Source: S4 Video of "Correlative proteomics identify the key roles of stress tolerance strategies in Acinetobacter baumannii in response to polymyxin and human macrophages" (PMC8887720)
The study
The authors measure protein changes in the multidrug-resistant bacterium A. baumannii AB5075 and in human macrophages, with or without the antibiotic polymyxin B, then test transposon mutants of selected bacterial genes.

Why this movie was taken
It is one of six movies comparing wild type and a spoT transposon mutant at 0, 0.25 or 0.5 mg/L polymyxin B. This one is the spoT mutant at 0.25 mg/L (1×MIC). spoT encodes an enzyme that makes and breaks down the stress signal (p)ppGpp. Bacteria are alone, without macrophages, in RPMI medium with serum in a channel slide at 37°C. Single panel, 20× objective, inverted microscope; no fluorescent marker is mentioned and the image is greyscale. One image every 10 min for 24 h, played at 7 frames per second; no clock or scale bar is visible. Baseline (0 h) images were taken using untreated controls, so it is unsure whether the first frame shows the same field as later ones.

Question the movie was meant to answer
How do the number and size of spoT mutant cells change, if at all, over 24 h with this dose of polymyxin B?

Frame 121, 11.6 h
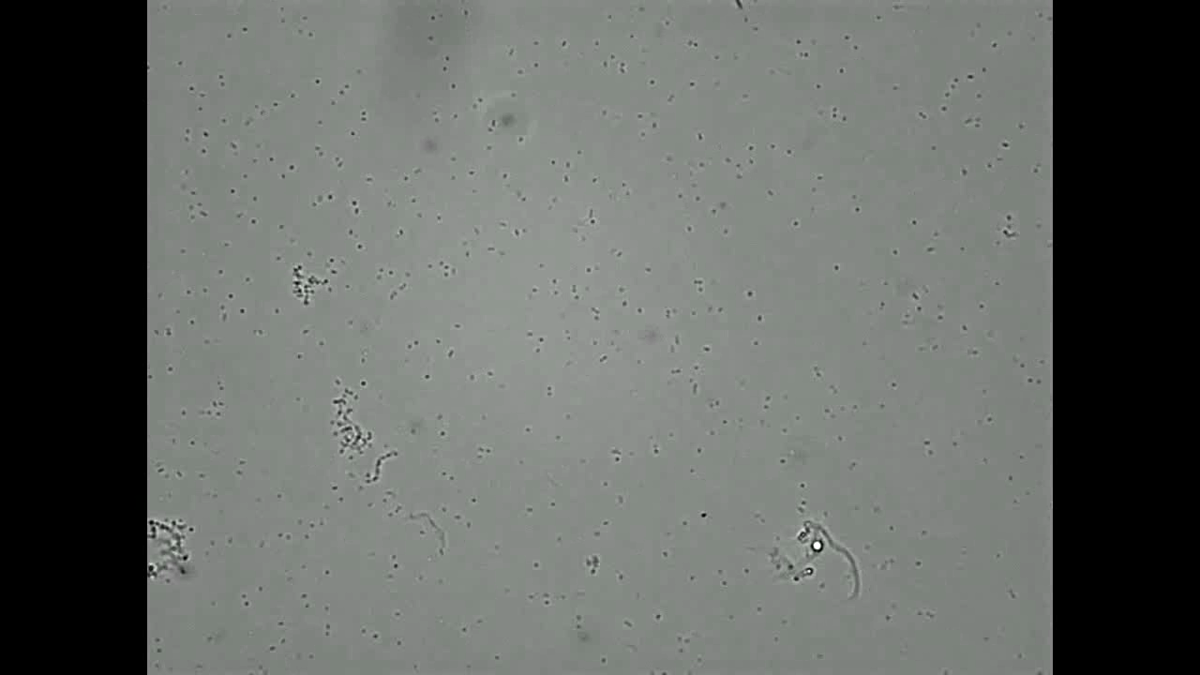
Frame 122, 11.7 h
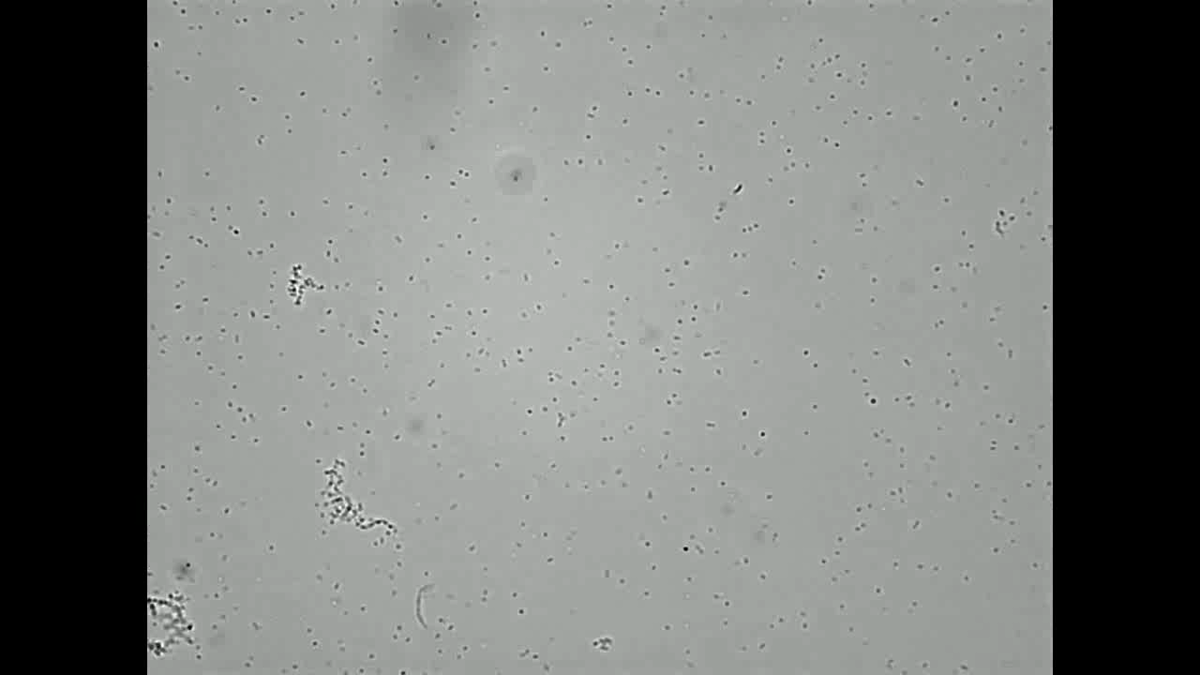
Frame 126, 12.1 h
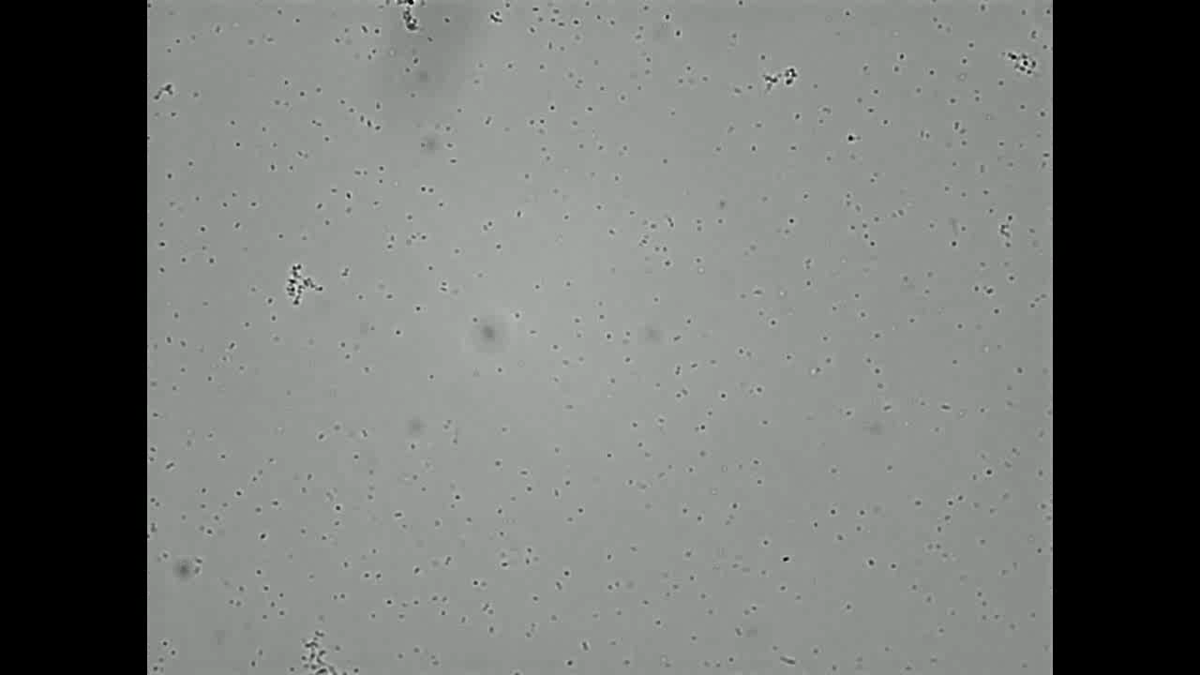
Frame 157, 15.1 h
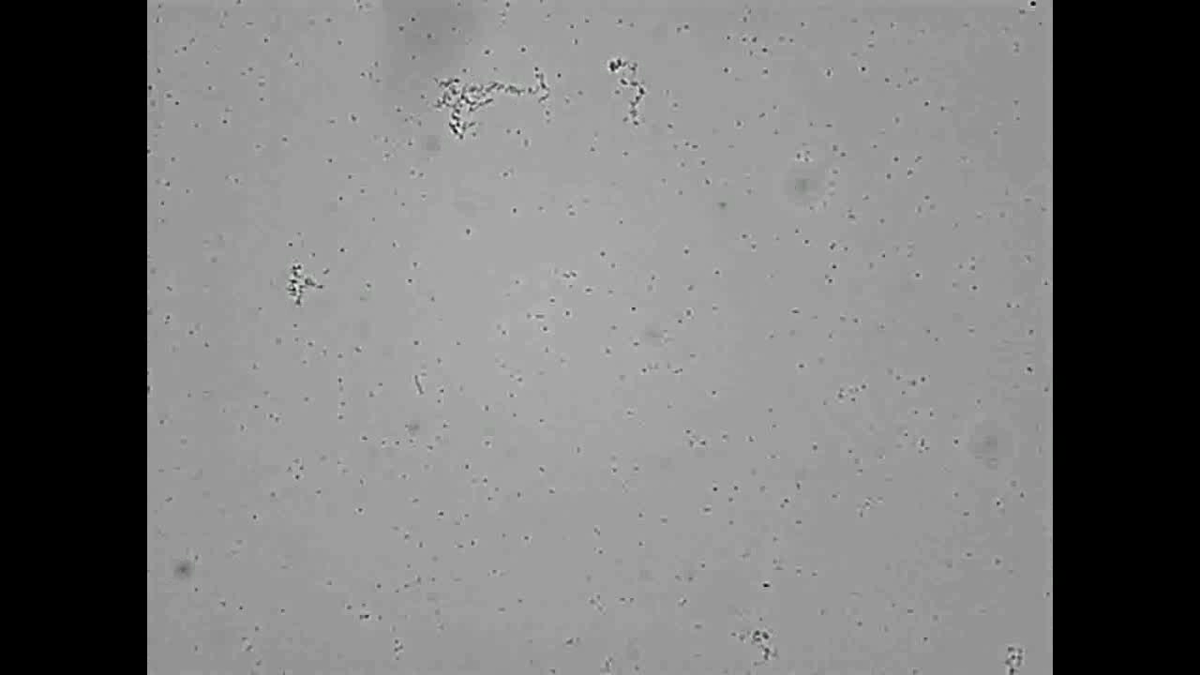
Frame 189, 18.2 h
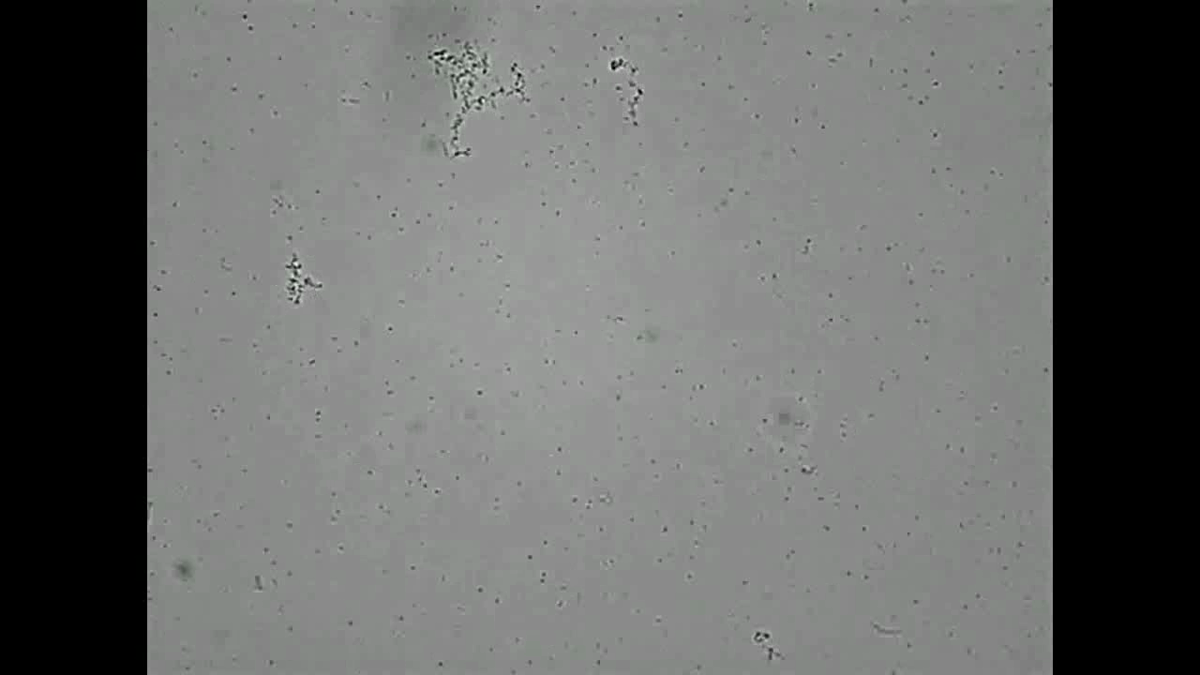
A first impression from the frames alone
Aggregates grow by catching passing clumps while the population does not multiply. The frames show an arm of the large aggregate carrying a new cross-piece at 15.1 h after a clump approached, and further branches by about 16.1 and 17.4 h. The A-shaped clump gains at its tip by 18.1 h, and the chain gains a knot by 18.6 h. Each gain follows a visible arrival within one or two images. Multicellular structure therefore builds with no net growth, which an endpoint biofilm or turbidity assay would misread as growth. The cause is a guess: polymyxin neutralising surface charge, released DNA or proteins, serum bridging, or a (p)ppGpp-driven adhesive programme.

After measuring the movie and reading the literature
Drug-stalled bacteria clump by collision, not growth
In one field of an Acinetobacter stress-signal mutant held in check by polymyxin B, two branched clumps and a chain got bigger in sudden steps (five of five reported events) as drifting pieces joined them and stayed, while the number of bacteria in view did not rise.

The tests that would identify the cause of clumping (viability, enzyme digestion, killed cells, two-colour mixing) cannot be run on these movies, and the automatic cluster measure failed to separate wild type from early mutant fields. What follows is therefore a firm statement about how these aggregates gained material and a weak one about why.

In this field of spoT mutant A. baumannii under 0.25 mg/L polymyxin B, all five reported dockings, on three structures, are real. A clump seen at frames 153-156 becomes a cross-piece at 157; pieces join the large aggregate at 167 and 181, the A-shaped clump at 187 and the chain at 193-194. Three more occur in the mutant at 0.5 mg/L. The donor was seen whole beforehand in six of eight. Attached pieces pivot with the host and stay for hours, so this is not overlap in depth.

The large aggregate's area steps from 1280 to 1633, 1954 and 2308 px, then is flat for nearly five hours at 2143; the chain goes from 572 to 686 px. The A clump step is clear by eye but within measurement noise. One S6 aggregate rises slowly between dockings (27.5 +/- 7.2 px/h), so small-piece capture or some growth is not excluded; another does not change at all over 109 frames.

Dots per S4 image vary between about 590 and 750 without a net rise, and total dark area does not increase. The field is open, so this means no visible net increase, not proof of no division. In S6 the count rose early (317 to 718) before settling near 520. Flat dark area also speaks against the reader's remark that turbidity would misread this as growth.

By eye, wild type at 0.25 mg/L stays dispersed for nine stalled hours, and wild type at 0.5 mg/L lacks anchored branched aggregates. The untreated mutant shows none before it crowds, but only over 2.3 hours. With one field per condition, slide, inoculum or fibre contamination remain possible.

Late in both mutant movies, moving clumps go mostly down the image, beyond a shuffled control, and seven of eight pieces join an upper part: tethered aggregates intercept drifting sticky material. Cell damage as the glue is inferred from the paper's separate killing assay.

The paper plots the flat counts (Fig 5); the passages searched do not mention clumping. The nearest paper opened, PMC12742793, links polymyxin B to ppGpp in this species without describing clumps. Peptide agglutination and planktonic aggregates are known from abstracts, so this is a new case of a known kind.

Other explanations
1) Clonal growth as the source of the recorded steps: against, each gain occurs within about one image interval, with a donor seen in 6 of 8, and S6 left (-2.0 +/- 2.2 px/h) and S6 right before its docking (1.1 +/- 1.4 px/h) do not grow. For: slow rise of S6 centre (27.5 +/- 7.2 px/h). About 5%; a small growth contribution is not excluded.
2) Overlap at different depths: against, joined pieces pivot with the host and persist for hours. About 2%.
Causes of stickiness: 3) polymyxin charge neutralisation alone: against, WT at the same dose stays dispersed by eye for about 9 h, about 10%. 4) spoT/(p)ppGpp adhesive programme: no expression data; untreated-mutant control lasts only about 2.3 h, about 15%. 5) Fibres or debris in this preparation, or a slide/inoculum difference: fibres, curls and a refractile body are visible in S4; one field per condition cannot exclude it, about 20%.
The reader's remark that turbidity would misread this as growth came out against it: total dark area did not rise. A biofilm endpoint assay was not tested.

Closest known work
Nearest paper OPENED (by keyword): PMC12742793. Same: A. baumannii, (p)ppGpp enzymes, polymyxin B exposure (induces ppGpp); it describes SpoT there as mainly a hydrolase. Differs: no passage returned describes clumping. Left as new: capture-driven aggregates in the treated spoT mutant. Source PMC8887720 also opened.
Abstracts only, not opened: PMC12843791, planktonic A. baumannii aggregates tied to adeG loss and antibiotic tolerance, genetic and without live docking; PMC5736615 and PMC3486885, cationic antimicrobial peptide/protein agglutination of bacteria, other agents; PMC8514234, gut bacterial cluster-size kinetics, in vivo without drug; PMC8366539, ppGpp-deficient A. baumannii and biofilm, no polymyxin; PMC13595966, time-lapse with PI of polymyxin-treated A. baumannii, no clumping in the part shown.

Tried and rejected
First counting script gave no output, another failed on import; both replaced. Duplicate frames as the cause of steps: rejected. Automatic cluster fraction as a strain comparison: it did not separate WT from early S4, and is confounded by adaptive thresholds, a timestamp in the WT crop and crowding, so the strain contrast rests on inspection by eye. Drift before frame 60 not clearly directional. Searches found no direct report of polymyxin-induced clumping in Acinetobacter.

